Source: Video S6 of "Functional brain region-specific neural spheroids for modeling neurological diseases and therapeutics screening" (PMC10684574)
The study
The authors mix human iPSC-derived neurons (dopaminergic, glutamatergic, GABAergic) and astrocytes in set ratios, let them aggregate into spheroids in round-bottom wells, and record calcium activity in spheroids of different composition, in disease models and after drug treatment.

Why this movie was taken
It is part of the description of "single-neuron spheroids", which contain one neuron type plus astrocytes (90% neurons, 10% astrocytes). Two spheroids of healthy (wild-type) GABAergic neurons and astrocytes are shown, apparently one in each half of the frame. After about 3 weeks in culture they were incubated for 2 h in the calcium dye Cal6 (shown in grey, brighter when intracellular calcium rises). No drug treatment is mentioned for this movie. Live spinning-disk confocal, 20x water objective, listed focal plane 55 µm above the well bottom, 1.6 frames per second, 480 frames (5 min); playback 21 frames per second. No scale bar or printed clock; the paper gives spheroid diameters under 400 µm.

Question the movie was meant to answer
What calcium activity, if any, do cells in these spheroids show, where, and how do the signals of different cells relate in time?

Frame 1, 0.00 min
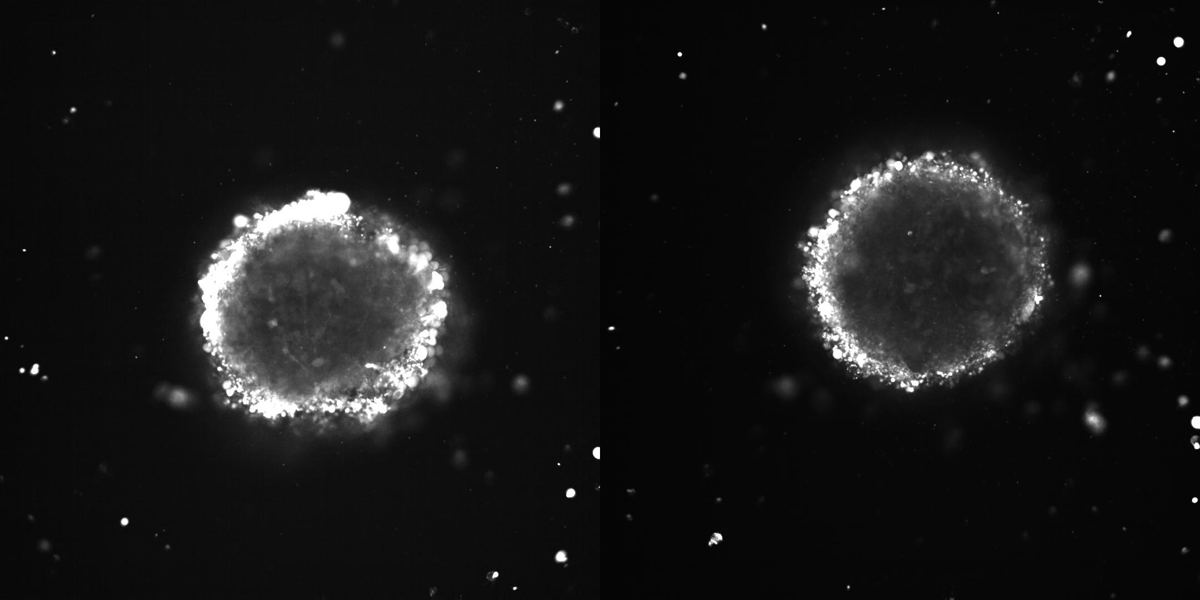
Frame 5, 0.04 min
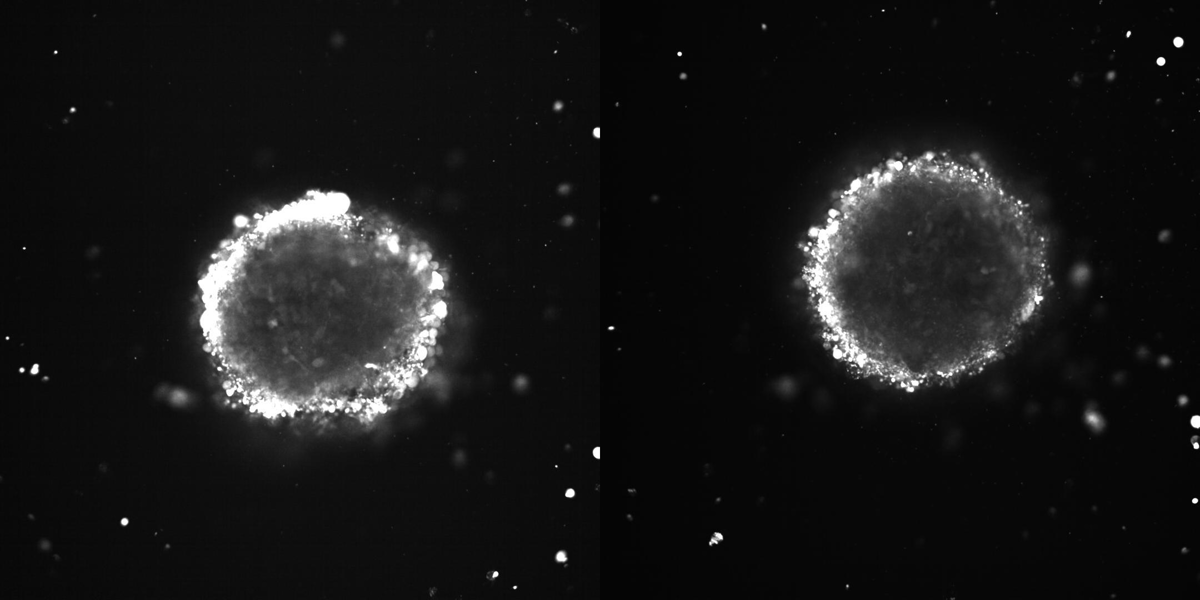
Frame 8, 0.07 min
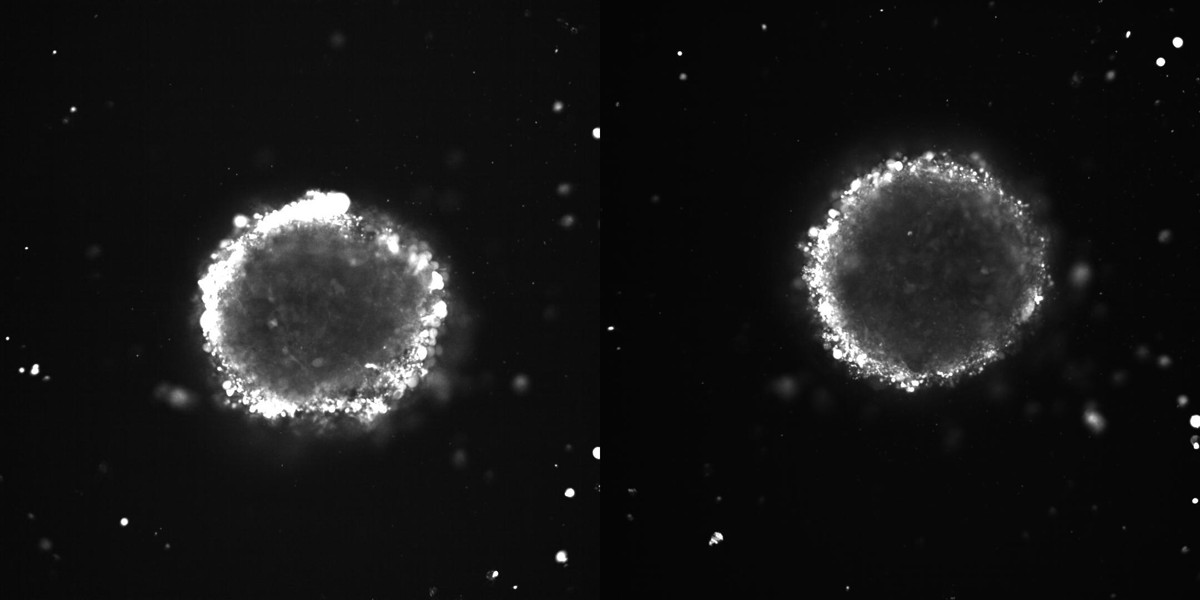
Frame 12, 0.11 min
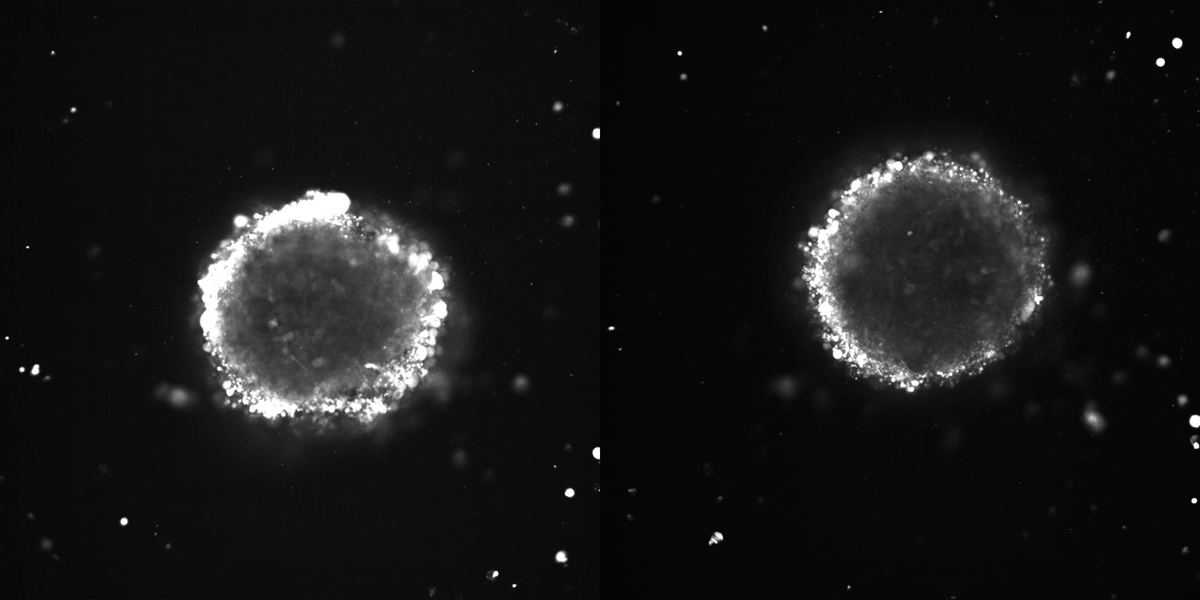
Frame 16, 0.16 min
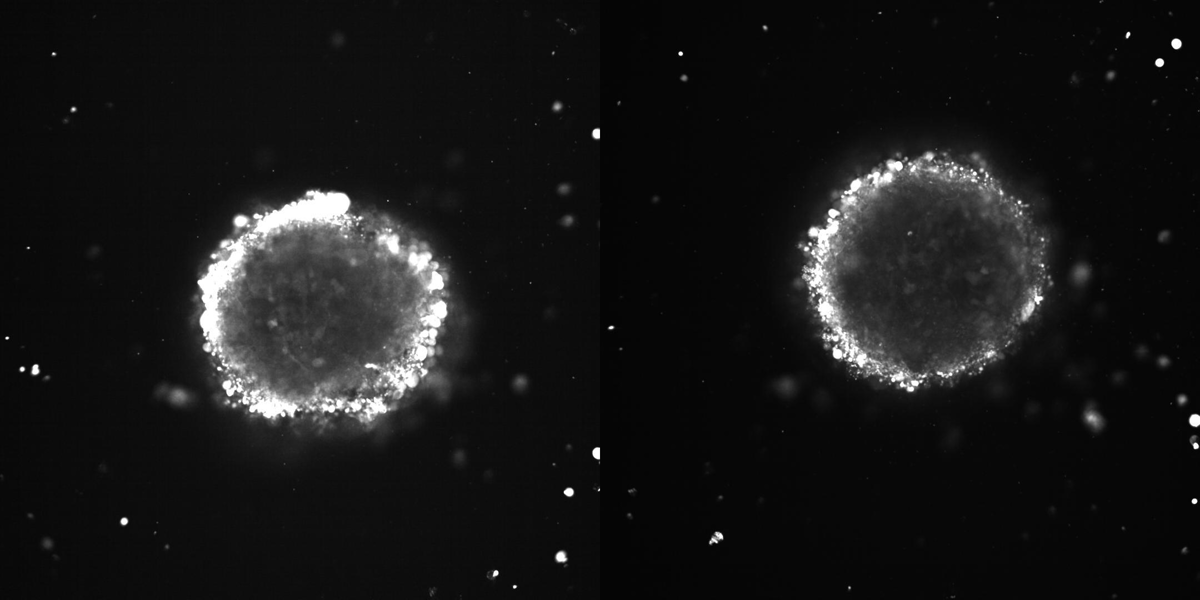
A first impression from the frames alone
Spheroid built from GABAergic neurons and astrocytes pulses as a population every 8-9 s without added excitatory neurons. Seen and recorded in the notes: about 33 diffuse core rises, most of the core joining within about one frame, while the empty medium and a persistently bright cell do not pulse. Established knowledge: mature GABA transmission mostly inhibits, but GABA can depolarize immature neurons with high chloride. Inference: depolarizing GABA, gap junctions, rebound firing after shared inhibition, astrocytic signalling or contaminating excitatory neurons could synchronize the cells. Rebound from inhibition deserves separate consideration, since it would give population rhythm even with hyperpolarizing GABA.

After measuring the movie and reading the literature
Mostly inhibitory neuron balls still pulse in weak unison
Two of two balls made from cells sold as inhibitory human neurons, plus a few support cells, brighten faintly and together about every 9 to 10 seconds; the paper calls such balls unsynchronised yet plots a similar ripple, and what drives it is untested.

What drives this rhythm is untested: no blocker, stain or fixed control accompanies these spheroids. What is seen is narrower than the title but real.

The left spheroid of Video S6 gives 31 core rises in frames 31-480, every 8.9 s (CV 0.14), about 6.8% peak to trough; 96% of core blocks follow above chance, 92% of measurable blocks with zero lag. The right spheroid, which the reader left out, pulses every 10.5 s at 3.9%. Medium and debris do not follow. Focus wobble was tested: the pulse does not match the pattern defocus would make (r -0.07), and fine contrast rises with brightness.

How many cells join is less certain. Without saturated pixels, 25 of 77 bright spots (left) and 17 of 91 (right) pulse beyond their own surround, against under one expected by chance. Most spots do not, 5 and 3 go the other way, the halo outside the left spheroid follows partly, and the strongest source is one side of the rim. Spot-pair R2 is 0.27 and 0.04, against 0.83 in a VTA-like spheroid. 'Most of the core' describes pixels, partly spread light, not counted cells.

Across movies, the rhythm is regular in 4 of 4 Cal6 GABA spheroids (S6, S8) but 0 of 4 GCaMP6 spheroids (S5, S7), a split that I cannot explain.

The paper cites this video for lack of synchrony, score about 0.17. Both can hold: a weak common pulse diluted by noise and private activity gives a low mean correlation. Its own Supplementary Fig. 5a plots a similar small ripple, with and without astrocytes, unnamed; whole-well traces are nearly flat. What is left as new is the explicit shared-pulse count.

On mechanism, the leading inference (about 45%) is a glutamatergic minority. The product family is described as 10-15% glutamatergic with a mainly inhibitory GABA tone (PMC8395001), and adding 10% dopaminergic neurons to GABA neurons suffices for a small rhythm. Against it, the authors' own GABA cultures show only faint vGluT, and 2D arrays show no visible common bursts. Depolarizing GABA, and gap junctions or rebound, stay open at about 15% each; other human networks keep synchrony under bicuculline. Astrocytes look unnecessary.

The decisive test is a glutamate-receptor blocker, then gabazine, on Cal6-loaded GABA spheroids, with vGluT counts from the same lot and a fixed, dye-loaded control.

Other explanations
1. Depolarizing GABA (15%). For: 3-week human iPSC neurons; weak vGluT in Supp Fig. 3. Against: inhibitory tone reported for this product (PMC8395001). Chloride not measured.
2. Gap junctions or rebound after shared inhibition (15%). For: PMC5845705 suggests early human synchrony needs gap junctions and not GABA-A signalling. Against: no direct evidence; 1.6 fps cannot resolve rebound.
3. Astrocyte calcium (5%). Against: the paper's astrocyte-free trace also ripples; near-zero lag across the core.
4. Another or mixed driver (12%), including a non-glutamatergic contaminant.
5. Instrument or optics alone (8%). Against: tests in a check, static medium and debris, different periods. For: regular only in Cal6 spheroids (4/4), not GCaMP6 (0/4).
Separate from these: scattered light from bright rim cells probably inflates the extent. For: halo r 0.46, most spots show nothing beyond their surround. Against it being all: 7/39 spots in the half away from the hot spot still pulse, and core fine contrast rises.

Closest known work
Nearest, opened: PMC10684574 (source). Same preparation, similar ripple plotted in Supp Fig. 5a, described as not synchronous. Left as new: only the explicit statement that the ripple is shared across the core and resolved spots, with counts, in 4 of 4 Cal6 spheroids.
PMC8395001 (opened): same product family in 2D; 10-15% glutamatergic, inhibitory tone, spontaneous spikes; no shared calcium rhythm in the passages read.
PMC5845705 (opened): synchronous calcium events in mixed human stem-cell networks persist under bicuculline; 2D, mixed.
PMC12745381 (opened): GABA neurons added to a glutamatergic majority raise spike frequency and lower amplitude; 2D.
PMC7581002, PMC5572250 (abstracts only): mixed cortical spheroid oscillations; GABA-plus-glutamate giant depolarizing potentials.

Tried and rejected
Off-centre masks corrected. Mean-normalised sharpness (r -0.81) looked like defocus; the absolute contrast and Laplacian tests with correct masks did not support that. Undetrended pair correlation (0.73-0.90) rejected as shared bleaching. Mean local-subtracted pair correlation (about 0) goes against widespread cell synchrony at face value, but surround subtraction cancels shared signal, so spot counts against a shifted null were used. Spot totals depend on the rule: 28/137 and 21/136 with saturated spots and a looser field, 25/77 and 17/91 without. No convincing travelling wave at 1.6 fps. My first estimate for contaminating neurons (55%) was lowered after opening Supp Fig. 3.

